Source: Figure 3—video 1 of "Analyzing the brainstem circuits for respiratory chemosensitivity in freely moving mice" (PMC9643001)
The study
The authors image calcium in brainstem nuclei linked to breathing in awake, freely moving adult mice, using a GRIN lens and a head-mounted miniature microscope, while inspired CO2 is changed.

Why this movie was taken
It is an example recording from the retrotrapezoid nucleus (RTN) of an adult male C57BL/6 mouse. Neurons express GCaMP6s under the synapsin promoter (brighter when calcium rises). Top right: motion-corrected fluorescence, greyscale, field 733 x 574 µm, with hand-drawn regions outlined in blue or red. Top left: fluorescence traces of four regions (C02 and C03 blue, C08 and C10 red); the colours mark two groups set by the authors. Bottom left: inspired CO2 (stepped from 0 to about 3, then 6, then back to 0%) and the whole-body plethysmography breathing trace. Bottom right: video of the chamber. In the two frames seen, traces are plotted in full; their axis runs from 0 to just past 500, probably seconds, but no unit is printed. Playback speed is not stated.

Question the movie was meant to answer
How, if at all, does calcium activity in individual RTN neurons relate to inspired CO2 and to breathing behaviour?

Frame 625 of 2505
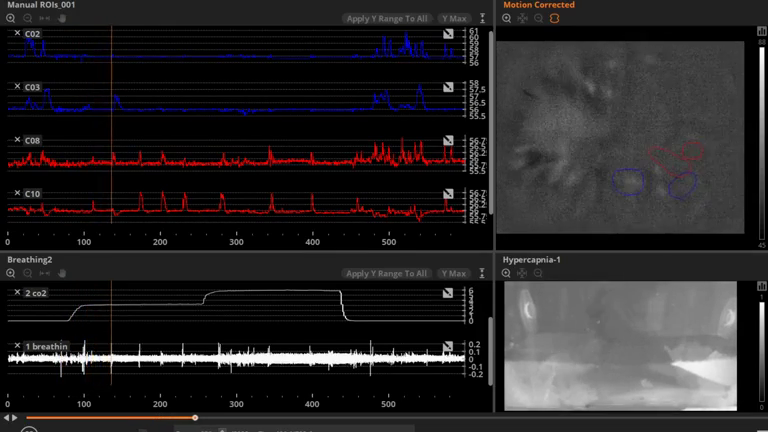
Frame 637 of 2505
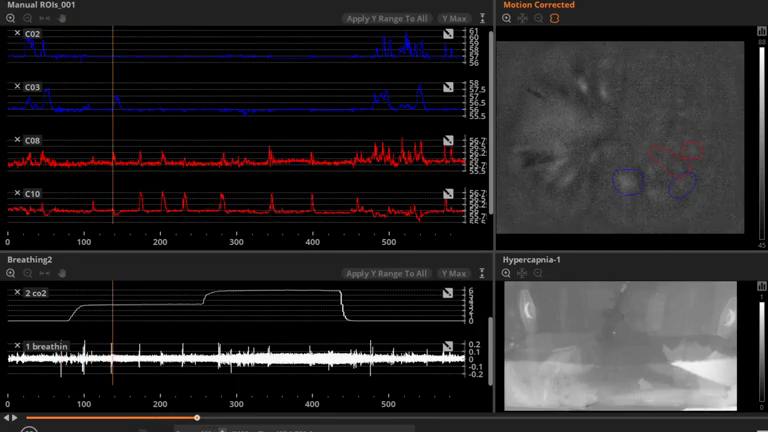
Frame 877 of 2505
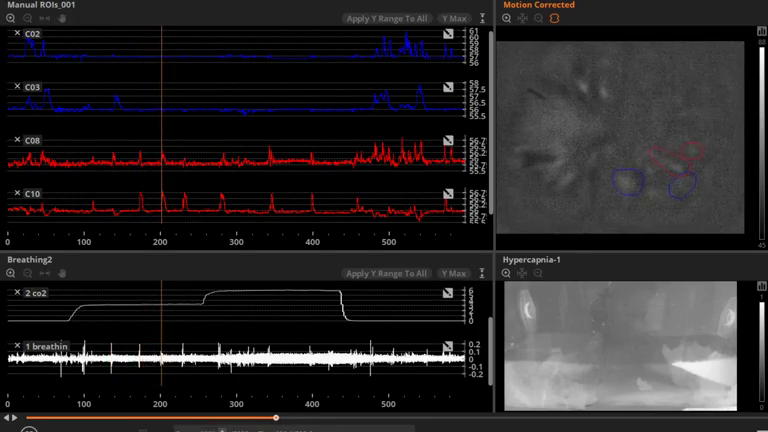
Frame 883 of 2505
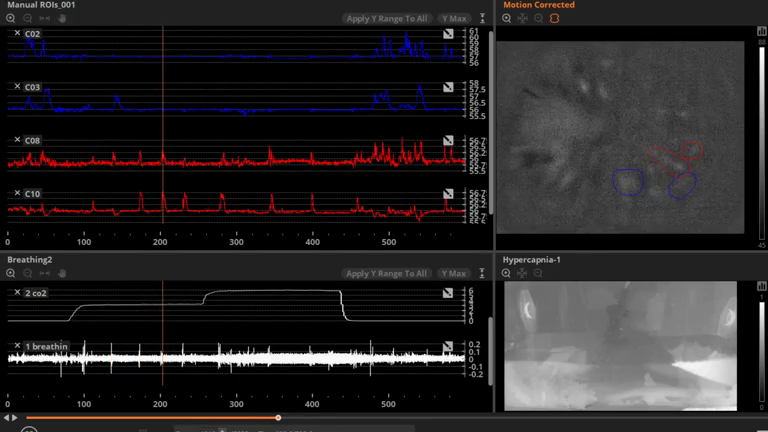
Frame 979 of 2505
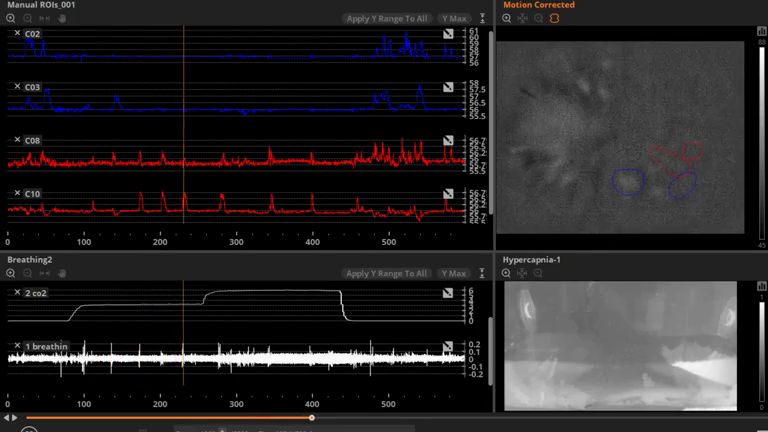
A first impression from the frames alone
C10 bursts tend to fall where a still period ends, so the cell may mark brief arousals accompanied by a large breath. Seen: the mouse holds nearly fixed postures (frames 715-858, 1001-1144, 1430-1573 and 1645-1807), and large C10 bursts occur when several such periods break up (about 171, 200, 229, 276, 342 and 397). Deflections near 420 and 425 that do not interrupt stillness bring no burst, and large movements within active periods bring none either. Exceptions: stillness ends near 136 without C10, and the burst near 457 comes about 7 s after movement resumes. Established knowledge: sighs commonly accompany arousal from sleep, and CO2 promotes arousal. Inference: the relevant variable may be a transition out of quiet rest or sleep rather than a breath or a movement alone.

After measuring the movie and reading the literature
Brainstem "sniff" cell fires when stillness ends
In one recording from one mouse, a single brainstem neuron that the authors call sniff-related gave its eight largest bursts when the animal began to move after at least 16 seconds of keeping still (8 of 10 such moments, against 0 of 10 movements after shorter pauses); whether the mouse was waking, sniffing or reacting to carbon dioxide cannot be told.

What cannot be tested comes first. There is no EEG or EMG, so neither sleep nor arousal can be shown; sniffs cannot be scored breath by breath; and the pattern comes from one cell in one session, with a stillness cut-off chosen after seeing the data.

The retrotrapezoid nucleus helps match breathing to blood CO2. The authors call C10 sniff-coding. The first reader proposed that its bursts mark the end of still periods, perhaps brief arousals with a large breath.

The timing is real. I re-measured C10 from image pixels and movement from the chamber video, after excluding faint encoder flashes that imitate movement. Ten movement bouts followed at least 16 s of stillness and eight carried a large C10 event; ten followed shorter pauses and none did (p=0.0007). The authors' own movement marks for this recording, in Figure 1E, agree with my bout times within seconds. Seven breathing deflections during activity brought no event, nor did one during stillness.

Evidence against a clean rule: bouts at 61 and 135 s had no burst, the 457 event came 5.7 s late, a stricter motion threshold lowers the count to 7 of 11, leaving flashes in at the lowest threshold removes significance, and another background correction shows small events in active periods at 29, 541 and 581 s. Between 106 and 460 s there is only one short-pause bout to compare, so CO2 and elapsed time are not separated from rest.

Tissue motion is unlikely to cause the bursts: the brightening has one cell's shape, several events occur without image shift, and six regions in the GFP control gave no positive event at 43 movement bouts.

The rule is not general. C08, also called sniff-coding, fires within activity, and seven cells of other classes in three movies are at chance.

The interpretation is therefore only partly supported. A response at the change from rest to activity is the best account. Arousal from sleep is conjecture, and a large breath is not present at every event. Sniffing on rousing would satisfy the authors' label too.

The source plots the bursts (Figure 3) and the movement (Figure 1E) in separate places, but I found no statement joining them. The nearest other paper opened links sighs with arousal in the ventral medulla. What is left as new is one cell's dependence on preceding stillness: a reason to control for prior rest before calling a cell sniff-coding.

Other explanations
1) Sniff-coding, the authors' reading (about 25% as the whole story): activity leads the sniff by 0.4-0.8 s. For: breathing is disturbed at every event. Against: no C10 event in 61-106, 303-325 or 499-533 s of movement, but whether the mouse sniffed then was not measured. Sniffing on rousing would fit both readings.
2) CO2 or time gating (about 35% as a contributor): 6 of 8 events lie in 3-6% CO2 and both failures come early. Against: events at 457 and 573 in room air; silence at 303 in 6%. Not separable here, since only one short-pause bout falls in 106-460 s.
3) Recovery time after each burst (about 10%): against, bouts at 477-547 come 20-90 s after the 457 event and are silent.
4) Motion artefact as the source (about 3%): residual field shift reaches 13 px (60-100 s), 7 px (near 310) and 4.7 px (136, 344), but four events have near-zero shift, and the GFP control has no positive event. Displacement or defocus could still hide bursts at 60-100 s; compensation found none.
5) Dark halo from C03 hiding a burst at 135 (about 5%): the far half of C10 shows none (z=1.1).

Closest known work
PMC9643001 (opened; source): same cell, same bursts, read as sniff-coding; movement of the same session plotted separately. Left as new: the bursts sort by preceding stillness.
PMC11952647 (opened, preprint), the nearest other paper: with EEG/EMG, sighs were consistently followed by arousal; stimulating ventral respiratory column astrocytes evoked both, RTN astrocytes neither; it cites Burke and colleagues for C1 neurons, partly in caudal RTN, being crucial for both. Same: ventral medulla and rest-to-active transitions. Differs: astrocytes and stimulation; no single RTN-region neuron at such transitions. That C10 could be a C1 cell is a guess; synapsin labels all neurons.
Abstract only: PMC11128025 (parabrachial FoxP2 calcium higher in wakefulness); PMC12187131 (parafacial NMB/GRP stimulation evokes sighs); PMC11672293 (parafacial zone astrocytes peak at sleep-to-wake); PMC4887653 (sniffing and whisking circuits).

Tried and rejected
Mean frame difference as motion score: key-frame flashes imitate movement. Motion artefact: checks. Hidden burst at 135: none. Order of C10 and movement onset: not resolvable at 1.3 s. C08, the other displayed Sn cell, does not follow the rule: peaks at 29 and 519-541 in activity and at 138. Other cell types: 7 cells in 3 movies at chance. The earlier count of one long still period in the GFP movie was threshold-dependent (0 to 7); the control result stands for movement bouts in general.

